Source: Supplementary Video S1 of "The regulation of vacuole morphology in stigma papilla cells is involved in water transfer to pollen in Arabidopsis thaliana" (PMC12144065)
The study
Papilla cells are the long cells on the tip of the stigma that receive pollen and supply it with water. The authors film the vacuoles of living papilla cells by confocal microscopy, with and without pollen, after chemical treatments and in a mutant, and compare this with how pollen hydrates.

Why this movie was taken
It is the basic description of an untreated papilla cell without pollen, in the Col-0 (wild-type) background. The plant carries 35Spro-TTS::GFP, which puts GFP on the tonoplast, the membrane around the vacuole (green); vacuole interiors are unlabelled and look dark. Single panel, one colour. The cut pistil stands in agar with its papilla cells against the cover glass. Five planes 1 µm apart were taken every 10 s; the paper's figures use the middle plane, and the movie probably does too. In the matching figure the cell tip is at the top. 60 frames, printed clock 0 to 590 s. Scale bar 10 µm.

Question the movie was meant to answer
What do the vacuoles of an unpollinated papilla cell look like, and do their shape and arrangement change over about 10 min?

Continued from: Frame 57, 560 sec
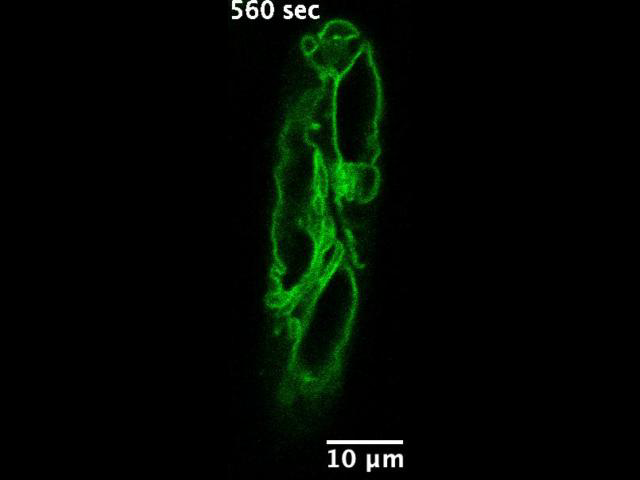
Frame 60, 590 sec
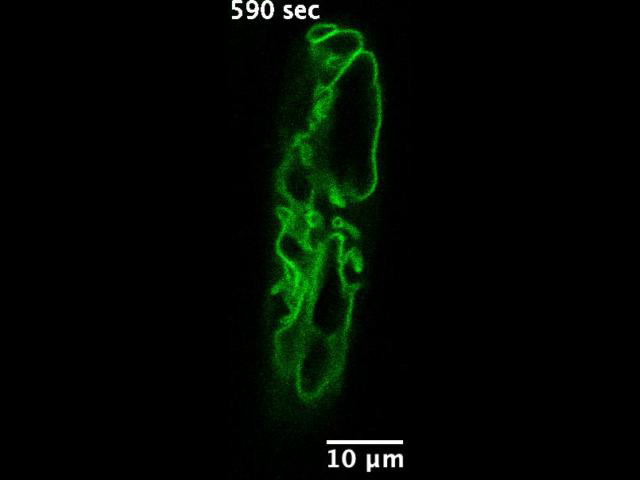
The papilla reopens its upper lumen and breaks the neighbouring elongated lumen into small compartments, so remodelling continues to the end of the movie. By 570 s the septum at the upper lumen's lower end is gone, restoring about 20 µm. The pinching-off I read at 560 s was therefore transient and more likely a fold or sheet than vacuole division. The lumen then broadens, and its inner boundary becomes a chain of small rings above a diffuse, probably tilted sheet.

The tonoplast band's top retreats about 4 µm by 570 s, weakening my case for sustained bidirectional streaming. The band gives way to an oval, then a small ring. The hooked strand is replaced by short rods and looped profiles, probably tubules or strands crossing the plane. The basal lumen lengthens to about 21 µm, with a faint new partition.

Over 590 s, large lumens recur while their boundaries keep changing without pollen. Streaming remains the likely driver, but this movie does not test actin or resolve vacuole connectivity.

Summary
The papilla stores most of its water in vacuoles, and the tonoplast, marked by TTS::GFP, partitions that store against the cytoplasm. Without pollen, this partitioning changed continually. At 0 s a main lumen nearly 30 µm long lay below a separate tip lumen. A basal septum closed by 110 s, while the tip opened into one long lumen by 150 s. A tonoplast finger reached about 17 µm by 240 s, a taut sheet walled off the tip at 290 s, and at 340 s one lumen spanned about 45 µm in this plane. Small compartments crowded the tip from 360 s; after another opening at 440 s, two elongated lumens overlapped only at their ends at 500 s and lay largely side by side by 540 s. At 590 s the upper lumen was broad, while its neighbour was broken into small compartments. The outer margin of the tonoplast stayed in place, yet open lumen in the plane nearly doubled by 320–330 s and then fell by more than half by 420 s. Space was therefore probably redistributed, largely between planes, but one plane cannot measure volume. Cytoplasmic streaming probably drives this by moving flexible, folded tonoplast, but neither actin nor vacuole connectivity was visualised.

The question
The movie answers clearly for this cell and plane. The resting papilla contains one to three large, elongated lumens with smaller compartments, rings, folds and sheets along the flanks, apex and base. Both shape and arrangement change within 10–20 s and do not settle over 590 s; successive images resemble each other less after about 230 s, so remodelling in this plane becomes faster. Frames at 0, 150, 290, 500 and 590 s show five different arrangements; 340–360 s shows an especially rapid switch from open to crowded. It answers only partly whether these are separate vacuoles that fuse and divide: one plane every 10 s cannot distinguish that from a connected, lobed vacuole moving through focus. The study's mock-treated and rop2-1 papillae also remodel without pollen, so the motion is not peculiar to this cell, but single cells cannot show how typical its pace is.

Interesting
First, septa that look complete vanish within tens of seconds (110–150 and 290–320 s), or appear in a single frame (480 s), and large lumens return. This suggests one connected vacuole, with moderate confidence. In tobacco suspension cells, apparently separate cavities in one plane proved to be one vacuole in three dimensions (PMC1190192), and bleaching a luminal dye showed connected lumens in young Arabidopsis root cells (PMC11635288). The same bleaching test, with fast three-dimensional imaging, would settle it here.

Second, folds, small rings and diffuse sheets recur, and crumpled profiles at 380–390 s give way to round ones by 410 s. The tonoplast may hold spare membrane for rapid volume change when pollen draws water; a membrane-reservoir role has been proposed for folded tonoplast in osmotically stressed cells (PMC1190192). That membrane is folded is fairly certain; the reserve function is speculative. Volume and surface measurements during osmotic shifts or pollen hydration would test it. Because GFP dimerisation has been proposed to create some folded tonoplast structures (PMC4411111), a monomeric, weakly expressed marker is needed.

Third, membrane inside the cell, relative to its edge, falls to about half by 240–330 s and then fully rebuilds, with more, smaller lumens after about 430 s. The mock-treated and rop2-1 unpollinated papillae follow nearly the same course, so chance in one cell is unlikely, and overall bleaching would not change the ratio or restore membrane. A shared response to the start of imaging, such as to blue light or mounting, or a shared focus drift, could cause it; confidence is low. Varying the laser dose and the wait before imaging, in volumetric movies of many papillae, would tell.

